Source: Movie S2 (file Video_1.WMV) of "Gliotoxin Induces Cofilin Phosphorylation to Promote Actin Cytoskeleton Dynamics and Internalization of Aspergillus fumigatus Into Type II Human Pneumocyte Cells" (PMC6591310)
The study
The authors examine how Aspergillus fumigatus and its toxin gliotoxin act on the actin cytoskeleton and the actin regulator cofilin in human A549 type II lung epithelial cells, and how this relates to conidial uptake.

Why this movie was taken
To follow cofilin in living cells exposed to conidia. A549 cells were transfected 48 h earlier with wild-type cofilin-GFP (green); A. fumigatus ku80 conidia expressing mCherry (red) were then added and imaging began immediately. No gliotoxin treatment is mentioned for this movie. Single panel, two-colour merge, spinning disk confocal, 40x objective, 37°C, 5% CO2, one frame every 2 min; printed clock (h:min:s) from 0 to about 7 h 38 min. Scale bar 25 µm.

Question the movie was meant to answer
How are the conidia and the cofilin signal arranged relative to each other over time?

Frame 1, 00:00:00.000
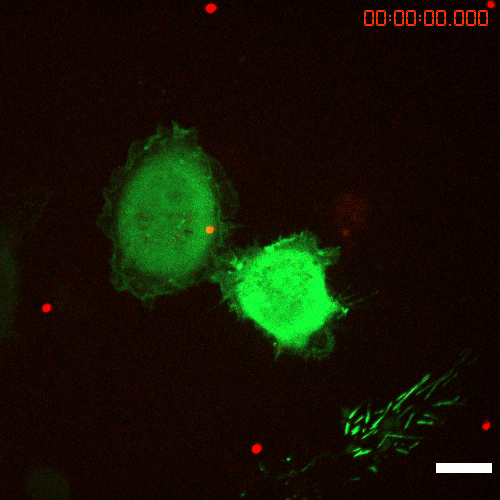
A549 cells, a model of the alveolar type II epithelium, carry cofilin-GFP here and have just met mCherry-expressing *A. fumigatus* conidia. Cofilin binds ADP-actin filaments, severs them and speeds their disassembly, returning monomers for new assembly; LIM kinases switch it off by phosphorylating serine 3, and phosphatases reactivate it. Because epithelial cells need to remodel cortical actin to engulf a spore, the movie asks whether cofilin gathers where conidia touch them. The GFP reports where cofilin is, not whether it is active.

At the start, the two central cells hold most of their cofilin as a diffuse pool, at very different expression levels. Both also carry it into thin, ruffled margins and spikes, where actin turnover is normally fast. A third cell, toward the scale bar, instead has cofilin in short, straight bars. These are probably cofilin-actin rods, which form elsewhere under stress or cofilin overexpression, though cofilin-decorated actin bundles are possible. They are present at time zero, so conidia are unlikely to have caused them.

One conidium overlaps the edge of the dimmer cell's body, with no clear cofilin ring; a single plane cannot show whether it is on or inside the cell. The others lie away from visible GFP, perhaps on untransfected cells.

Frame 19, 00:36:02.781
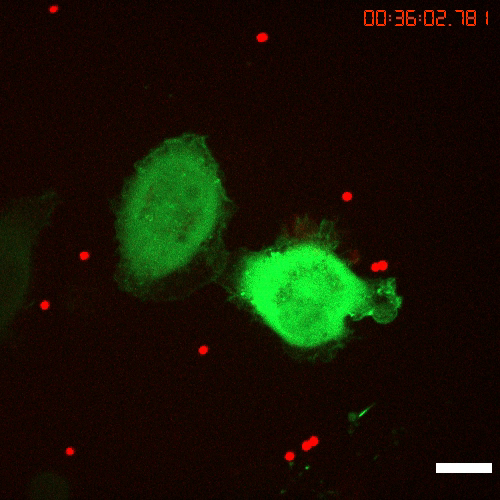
The strongly expressing cell is remodelling its edge on the side facing the rod-bearing cell. Its spikes there give way by 30 min to a broad, thin lobe, which by 36 min has folded into a rounded, cofilin-rimmed ruffle or bleb. This could be macropinocytosis-like, but it is much wider than a spore and holds none. A conidial pair nearby has been settled since about 18 min without touching it, so attraction to the spores is only a guess.

The conidium over the dimmer cell was not firmly held. It slides off, brushes the strongly expressing cell's spiky margin at 6 min, lies between the cells at 12 min and has settled some 25 µm away by 18 min, with no cofilin ring at either cell.

The third cell keeps its bars until 18 min and then loses them in place: they shorten, round into small blobs and fade, leaving one bar by 30 min. This looks like rod disassembly, which should return cofilin to the cytosol. Faint rounded bodies do glow among the bars at 20–22 min, but no diffuse pool lasts, so the freed cofilin is probably diluted or leaks from a failing cell. Overexpressed fluorescent wild-type cofilin forms spontaneous, persistent rods in neurons (PMC3877059), so the bars need not reflect the fungus.

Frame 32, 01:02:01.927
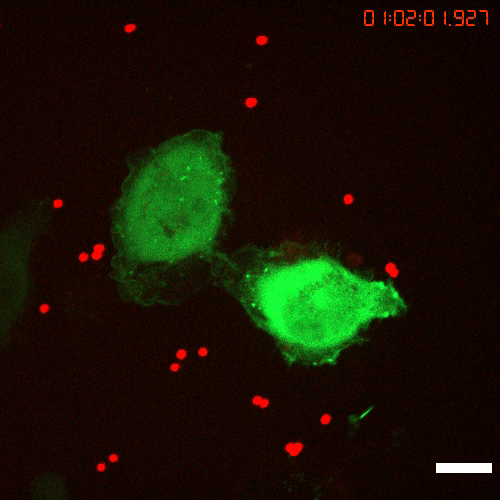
The conidia are still settling and catching on one another more than on cells. The number in the plane roughly doubles and small clumps form, probably helped by their hydrophobic coat. A pair meets the dimmer cell's edge at 44 min but by 48 min has moved off, ending beside another spore; two more lie at its thin margin at 54 min and are gone by 58 min. None gains a cofilin ring, so adhesion looks weak and no uptake is evident. One spore clump does carry a cofilin-bright speck from 44 min, but it has settled on debris of the rod-bearing cell, so this is not recruitment.

The strongly expressing cell fills its rounded ruffle with cofilin-rich cytoplasm, turning it into a tapered lobe by 62 min, and extends ruffles along its spore-free lower side from 40 min. The settled pair rotates and shifts near the lobe by 54 min, so it was not firmly anchored.

The dimmer cell contracts and re-extends: its body shortens from about 66 to 54 µm by 52 min, leaving a thin, folded lamella, and is back near 63 µm by 60 min. Small cofilin puncta appear, possibly actin patches or vesicles.

The last bar persists beside a faint rounded body, favouring a stable rod in a small cell remnant.

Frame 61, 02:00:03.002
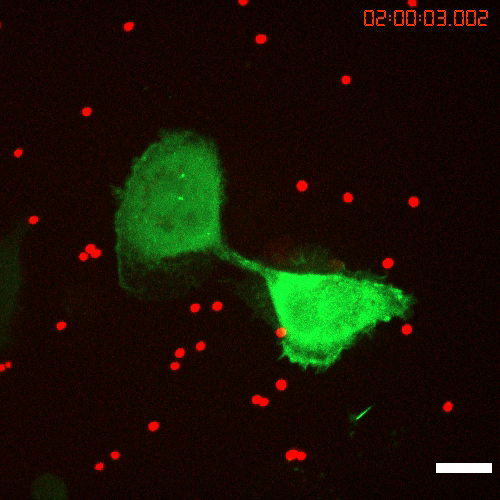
The strongly expressing cell now has its longest spore contact so far. A conidium lies over its cofilin-rich lower ruffle at 88–90 min, shifts about 10 µm along it every 2 min, and by 92–94 min comes to rest beside the cell body, where it barely moves. The spore thus reached the cell first; the margin then swings out and back until spore and cofilin signal overlap again at 118–120 min. No cofilin ring surrounds it, and its bright overlap at 90 min lies on a ruffle that was already rich in cofilin. Overlap alone cannot separate a spore lying on the membrane from one being engulfed. A second conidium rides on the cell–cell bridge at 102–106 min and leaves, and a thin cofilin-poor veil reaches a spore at 110 min but has parted from it by 120 min.

The two cells draw their loose, overlapping lamellae into one narrow tether between 92 and 120 min. The straight, tapering edges at both ends suggest actomyosin tension on a retained junction, though a late division bridge is possible. The dimmer cell loses most cofilin puncta and smooths its ruffles, probably reflecting slower peripheral actin turnover.

The isolated bar persists, supporting a stable rod.

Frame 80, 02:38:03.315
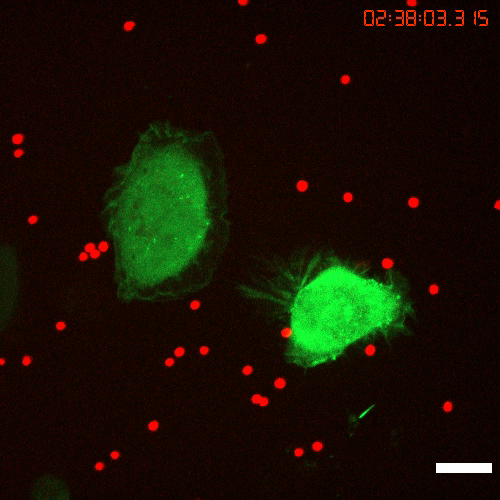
The two cells release their shared junction, but not in one step. The tether frays into parallel strands by 126 min and is a faint thread by 134 min, as the strongly expressing cell loses its tapered corner and rounds its body within a few minutes, as expected when actomyosin pull loses its anchor. At 146–150 min this cell pushes a thick, cofilin-rich process back along the thread almost to its neighbour, so the link was still usable as a track. The process withdraws by 154 min and the thread is gone by 158 min. The splitting favours pulled-out adhesive membrane over the single division bridge raised earlier. Around the former attachment, cofilin marks radial ribs, probably retraction fibres, actin bundles or membrane folds. The dimmer cell spreads a thin, ruffled lamella toward the gap and regains puncta, suggesting renewed peripheral actin turnover.

The conidium on the strongly expressing cell stays with its margin, its overlap rising and falling as the body recoils and refills, so attachment is firm but engulfment is unproven. Another overlaps the dimmer cell's outer edge for about 10 min, at 146–156 min, then leaves, probably joining the nearby spore cluster. Neither gains a cofilin ring. The rod persists.

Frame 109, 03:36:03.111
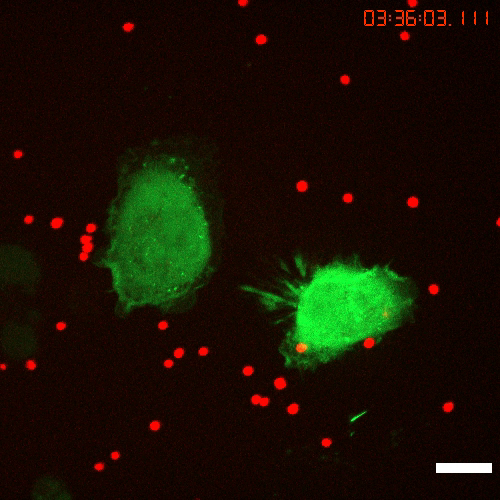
The strongly expressing cell takes two conidia onto its outer end and then loses them from view as it contracts. A second spore joins the one outside its upper margin by 174 min; one overlaps the cell by 178 min and both by 182 min, and they lie over cofilin-rich cytoplasm until 196 min. They fade from 200 to 204 min, just as the cell begins to reshape, and at 216 min a faint mCherry trace remains over the body. Rounding that lifts surface-bound spores out of the focal plane would explain this; uptake or loss of one spore is also possible. No distinct cofilin ring appears, though bright cytoplasm could mask one.

Between 200 and 206 min this cell's faint fringe gives way to thick cofilin-filled fingers, and its opposite margin becomes lobed, suggesting cortical contraction with retraction fibres or blebbing. By 216 min the lobes have smoothed and fewer fingers remain. The lower-edge conidium regains overlap, so it stays attached, but engulfment is unproven.

The dimmer cell begins to migrate, its body shifting about 13 µm away from its old upper end between 168 and 216 min while free spores stay put. It thins its gap-facing lamella and keeps peripheral puncta, without holding spores.

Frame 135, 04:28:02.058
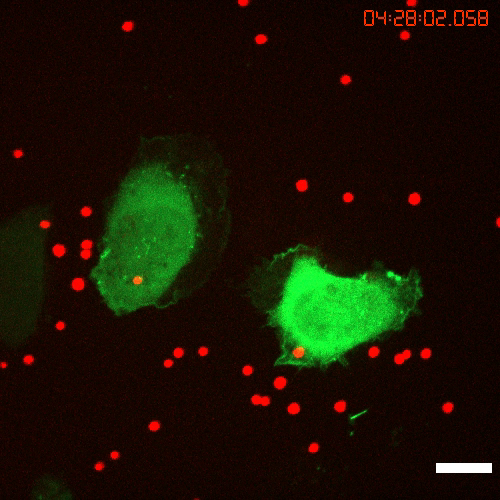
The dimmer cell now holds conidia for the first time. One spore at its lower margin at 218 min is carried about 14 µm inward by 226 min, while the cell itself hardly moves. At roughly 1.7 µm/min this fits transport on rearward-flowing membrane and actin, or inward carriage after uptake. Two more lie over its outer side by 230 min. One is back outside by 236 min; the other fades over the cell at 244–250 min without crossing the margin, so it probably moved to another height. The first stays sharp. No retained spore has a distinct cofilin ring.

The strongly expressing cell gives up its pair. One spore is sharp again over its outer end at 218–220 min and both by 232 min; they shift to the rim by 242 min and are off the cell by 246 min, when spores lie just outside. Carriage on the membrane and release fits better than engulfment. Its lower-edge conidium, by contrast, stays over the cell as the margin reshapes around it, so uptake or firm attachment remains possible.

This cell replaces its thick fingers with a thin veil, then from 260 min pushes its body into a tapered lobe beside a concave margin. Cofilin-bright patches there, away from spores, suggest ordinary cortical actin turnover. The dimmer cell spreads a broad, cofilin-rimmed lamella toward the gap. The rod persists.

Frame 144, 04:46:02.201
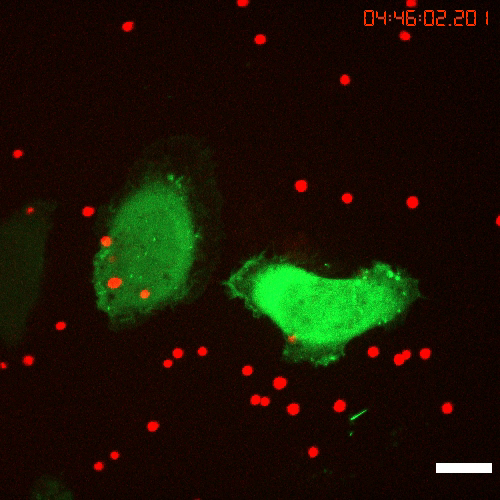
The dimmer cell is now gathering conidia rather than shedding them. A spore pair reaches its outer margin by 276 min and lies over it by 280 min; a larger spore joins by 284 min. The margin advances little, so the spores probably move inward, by rolling or by carriage on rearward-flowing membrane and actin. The spore retained earlier stays, making four. None has a distinct cofilin ring.

Three cell-associated spores lose brightness: one of the pair, the strongly expressing cell's lower-edge spore, and one over the faint neighbouring cell. Spores away from the cells stay sharp, so a general focus shift is unlikely. Movement to another height, through uptake or over the surface, is likelier; uptake remains unproven.

The strongly expressing cell fills its thin veil with cytoplasm and extends toward the dimmer cell behind a cofilin-rich ruffle, while its lower corner retracts. This looks like polarised spreading, with rapid actin turnover at a spore-free edge. The dimmer cell's gap-facing lamella fades. The rod persists.

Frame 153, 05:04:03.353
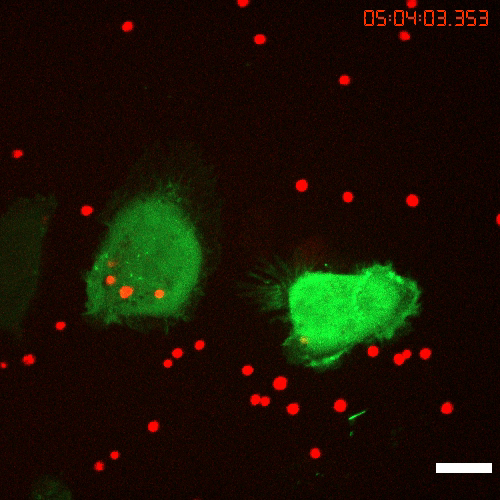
The strongly expressing cell abandons its advance toward the dimmer cell, so the polarised spreading I inferred was short-lived. Its leading lobe collapses mostly between 288 and 292 min, leaving radial cofilin-bearing strands outside a blunt body edge. These are probably retraction fibres still held by adhesions, with actomyosin contraction pulling the body back. The cell instead ruffles at its opposite end and builds a bright cofilin ridge along its lower lamella by 300 min, suggesting that actin turnover has shifted there.

Its lower-edge conidium is bright at 288–292 min, nearly lost by 300 min, then faintly back further inside the margin. It travels with the cell, but this flicker shows that fading alone is poor evidence of uptake.

The dimmer cell keeps its four conidia and shifts the three brighter ones several micrometres, two of them further from its outer margin. Firm surface binding with rearward carriage, or internalisation, would fit. No distinct cofilin ring forms around them. The faint neighbour's spore also dims, while free spores stay sharp.

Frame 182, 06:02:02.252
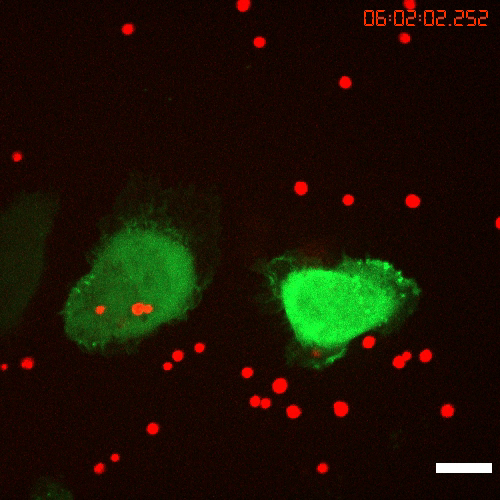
The dimmer cell now carries its conidia through several shape changes and takes on a fifth, the strongest sign yet of stable retention. Its body migrates about 13 µm toward its lower outer side, where a rounded lobe with small cofilin patches advances while the opposite end recedes. That lobe reaches a long-settled spore at 340 min, and by 342 min the spore lies over the cell, so here the cell came to the spore. The other four are all visible at 318 min; two of them alternately dim and return, and by 362 min three spores are sharp, two of them touching. Internalised spores moved with the cytoplasm would fit, as would spores bound to flowing surface membrane. None has a distinct cofilin ring.

The strongly expressing cell keeps its lower conidium between body and lamella; the spore stays bright until 360 min and is faint at 362 min. A cofilin-rich ridge beyond it nearly disappears at 342 min and returns by 352 min, probably ordinary ruffling rather than a phagocytic cup. Cofilin patches also build along its spore-free outer margin, suggesting local actin turnover.

The long-lived rod dissolves after five hours. At 316 min it rounds into a bright body of its own width, which turns diffuse by 320 min and fades by 328 min; a neighbouring speck lasts longer. The rod probably disassembled inside a small membrane remnant that then lost its contents.

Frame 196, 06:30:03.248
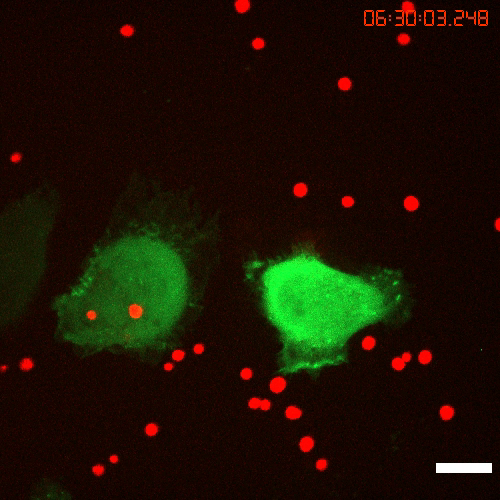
The dimmer cell keeps its conidia through another reshaping, which strengthens retention more than uptake. Its touching pair turns together as the smaller spore pivots around the larger, until only the large one is distinct at 390 min. A shared vacuole or spore-to-spore adhesion on flowing surface membrane would fit; the smaller spore may now lie above or below its partner. A third stays sharp, while of the other two only a faint trace shows near the lower margin. By contrast, a free spore below the other cell jumps about 20 µm between 386 and 390 min, showing how weakly some uncaptured spores are held. The cell's rounded outer lobe collapses into a pointed, concave-sided corner, suggesting contraction between adhesions.

The strongly expressing cell loses its lower spore from view between 372 and 376 min, and it has not returned by 390 min. Uptake, movement out of plane or release remain possible. The cofilin ridge beyond it strengthens and then persists without the spore, supporting lamellar actin turnover over a phagocytic cup. Cofilin patches thin along its outer margin.

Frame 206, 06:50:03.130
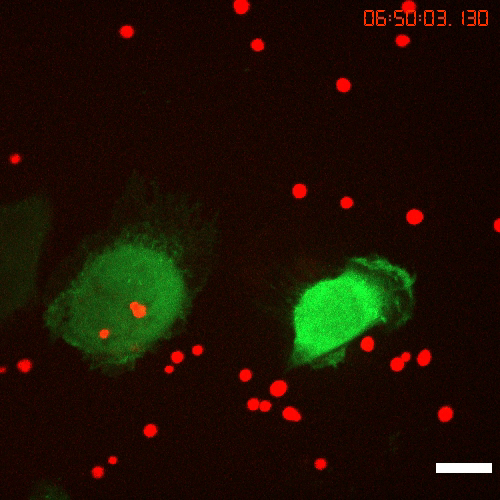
The strongly expressing cell polarises away from the dimmer cell, building its front before releasing its rear. From 396 min it ruffles its outer end, and by 404–406 min a broad lamella carries a thick cofilin-rich rim. Its gap-facing side stays spread until 406 min, then retracts by 410 min, leaving faint strands outside a compact body. Actomyosin contraction with rear adhesion release would explain the abrupt step; the strands are probably retraction fibres. The persistent lower cofilin ridge weakens and its lamella shrinks, so actin turnover has probably shifted to the spore-free front. A conidium beside the lower edge draws no cofilin, and the lost spore has not returned.

The dimmer cell still keeps its conidia: the smaller partner reappears by 394 min, so it had been hidden rather than released. The pair separates slightly at 404–406 min and then closes, favouring loose confinement or independent membrane attachment over rigid spore adhesion. The third spore moves about 10 µm as the pointed corner rounds out. No cofilin ring forms, so uptake stays unproven.

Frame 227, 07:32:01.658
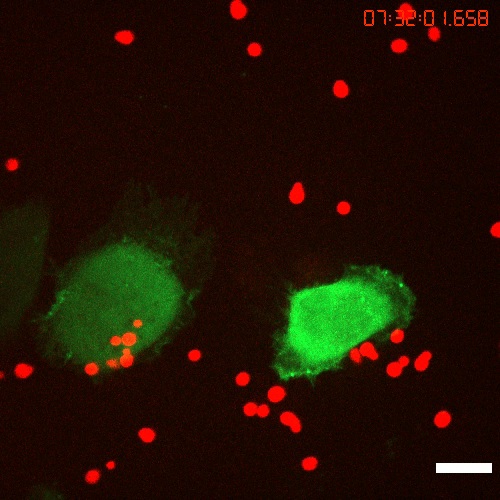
The conidia are probably breaking dormancy. Free spores have swollen two- to threefold in area since 3 h, and several now elongate: two are already longer than wide at 410 min, others turn pear-shaped from about 424 min, and one grows a curved protrusion. Such steady lengthening fits early germ tubes, which in this species first appear at about 6–7 h in growth media (PMC7825634), though a second spore touching some is possible.

The dimmer cell rises from five spores to seven. Its two faint spores brighten near the lower margin at 412–416 min, and two free neighbours touch that margin by 424 min and lie about 14 µm further in by 430 min, drawn in faster than the cell advances. Its old pair separates clearly, so a tight shared vacuole is unlikely. The first spore it caught has hardly swollen. The spores gather toward the lower margin, suggesting cytoplasmic or surface transport. No cofilin rings form, so uptake stays unproven.

The strongly expressing cell re-extends toward the gap at 424 min, then retracts by 432 min, leaving long fibres and thick cofilin-filled lobes at both ends. These thin to ruffled lamellae with marginal puncta by 452 min. From 442 min a faint spore brightens gradually at its lower edge, near where one was lost at 376 min; it may be that spore re-emerging, or a late arrival. Edge-touching spores attract no distinct cofilin, which still tracks the cell's own actin turnover.

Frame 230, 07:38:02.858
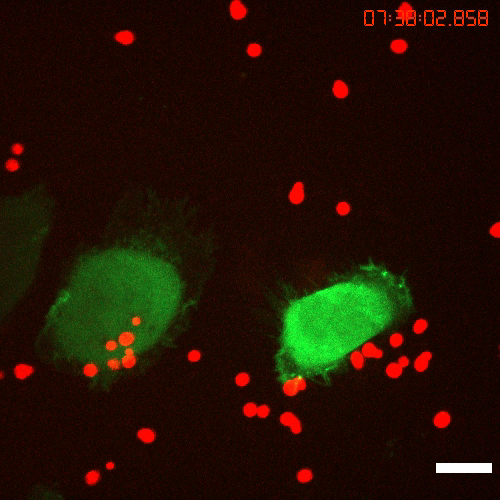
The strongly expressing cell gains a new conidial contact at its lower, gap-facing corner. A large spore with a smaller partner, which may be its own outgrowth, has been turning just outside; it is still clear at 452 min and by 456 min overlaps the margin. The corner scarcely advances, so the spore moved about 7 µm to it, by drift or by pull from thin protrusions. At 458 min a small bright overlap marks the contact. This could be local cofilin, but the margin carries similar puncta without spores, and no cup or ring forms. A spore below the outer end overlaps the edge at 456 min and is clear of it by 458 min. Meanwhile the cell turns its ruffled rim and gap-facing side spikier, suggesting retraction fibres or filopodia.

The dimmer cell keeps all seven spores, shifting them only slightly as a thin lamella extends beyond them and its upper body edge draws in. Retention is clear; uptake remains unproven. One isolated pear-shaped spore still lengthens measurably over these minutes, which supports germination. Throughout, cofilin has mainly followed cytoplasm and ruffles, not conidia.

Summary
Cofilin recycles actin by severing and disassembling older filaments, so it normally works where cell edges are being remodelled. In these A549 cells cofilin-GFP stays mostly diffuse, with patches and ridges at ruffles and lamellae. Conidia settle over the first hour, and their early cell contacts are brief.

The two main cells pull on a shared tether by 120 min and lose it by 158 min. The strongly expressing cell then cycles through spreading, contraction and retraction. It carries one lower-edge spore from about 90 min until that spore is lost from view at 372–376 min, and it releases a pair by 246 min. The dimmer cell migrates about 45 µm after 3 h while free spores stay put. It catches a lasting spore at 218–222 min, shows four by 286 min, five by 342 min and seven by 430 min, moving them as it reshapes.

Free conidia swell two- to threefold in area, and several elongate from about 410 min, probably early germination. Retention is clear, but a single plane without an outside-spore label cannot prove uptake.

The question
The movie answers partly. Conidia lie apart from the cofilin signal, at its margins, or over diffuse cofilin. Contacts shift from brief and peripheral to lasting overlap in the dimmer cell (286, 390 and 458 min). There is no distinct, sustained cofilin ring or cup: cofilin beside retained spores stays close to that of the surrounding cytoplasm, and over the largest spore it is often lower. The strongest cofilin patches mostly track ruffles, including spore-free edges (286, 390 min). Brighter overlaps, as on the strongly expressing cell's ruffle at 90 min and corner at 458 min, resemble spore-free margin. In fixed A549 cells phosphorylated cofilin, but not total cofilin, surrounded swollen conidia at 30 min (PMC4542120), so a ring of the inactive form could escape this reporter.

Brief recruitment between frames, or rings masked by bright cytoplasm, cannot be excluded. GFP also cannot report cofilin phosphorylation, and there is no spore-free control.

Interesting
1. The first spore caught by the dimmer cell hardly grows in apparent area over more than 3 h, while free spores of similar starting size double or more, and several elongate. Cell contact or internalisation might hold back swelling. Spores differ intrinsically, though: germination is asynchronous (PMC7825634), one late-caught spore was already small while free, and the largest retained one arrived swollen and kept growing. The free swelling is fairly certain, the cause tentative. Test: z-stacks with an outside-spore stain, tracking growth of each spore.

2. The dimmer cell accumulates seven spores, while its brighter neighbour keeps few. High cofilin might impair uptake, as overexpressing wild-type or S3A cofilin reduced internalisation of swollen conidia in A549 cells (PMC4542120). The cells may instead differ in position, migration or surface adhesion. With two cells this is a guess. Test: score bound and internalised spores against cofilin-GFP level in many cells, with GFP-only and S3A/S3E controls.

3. A third cell has cofilin bars before spores could plausibly act. Most shorten, round up and fade at 18–30 min; one lasts beyond 5 h, then rounds up at 316 min, turns diffuse and fades by 328 min. They are probably cofilin-actin rods from overexpression or stress, dissolving as cell remnants fail. Confidence is moderate. Test: stain endogenous cofilin and actin (rods typically lack phalloidin), with a viability dye and spore-free controls.

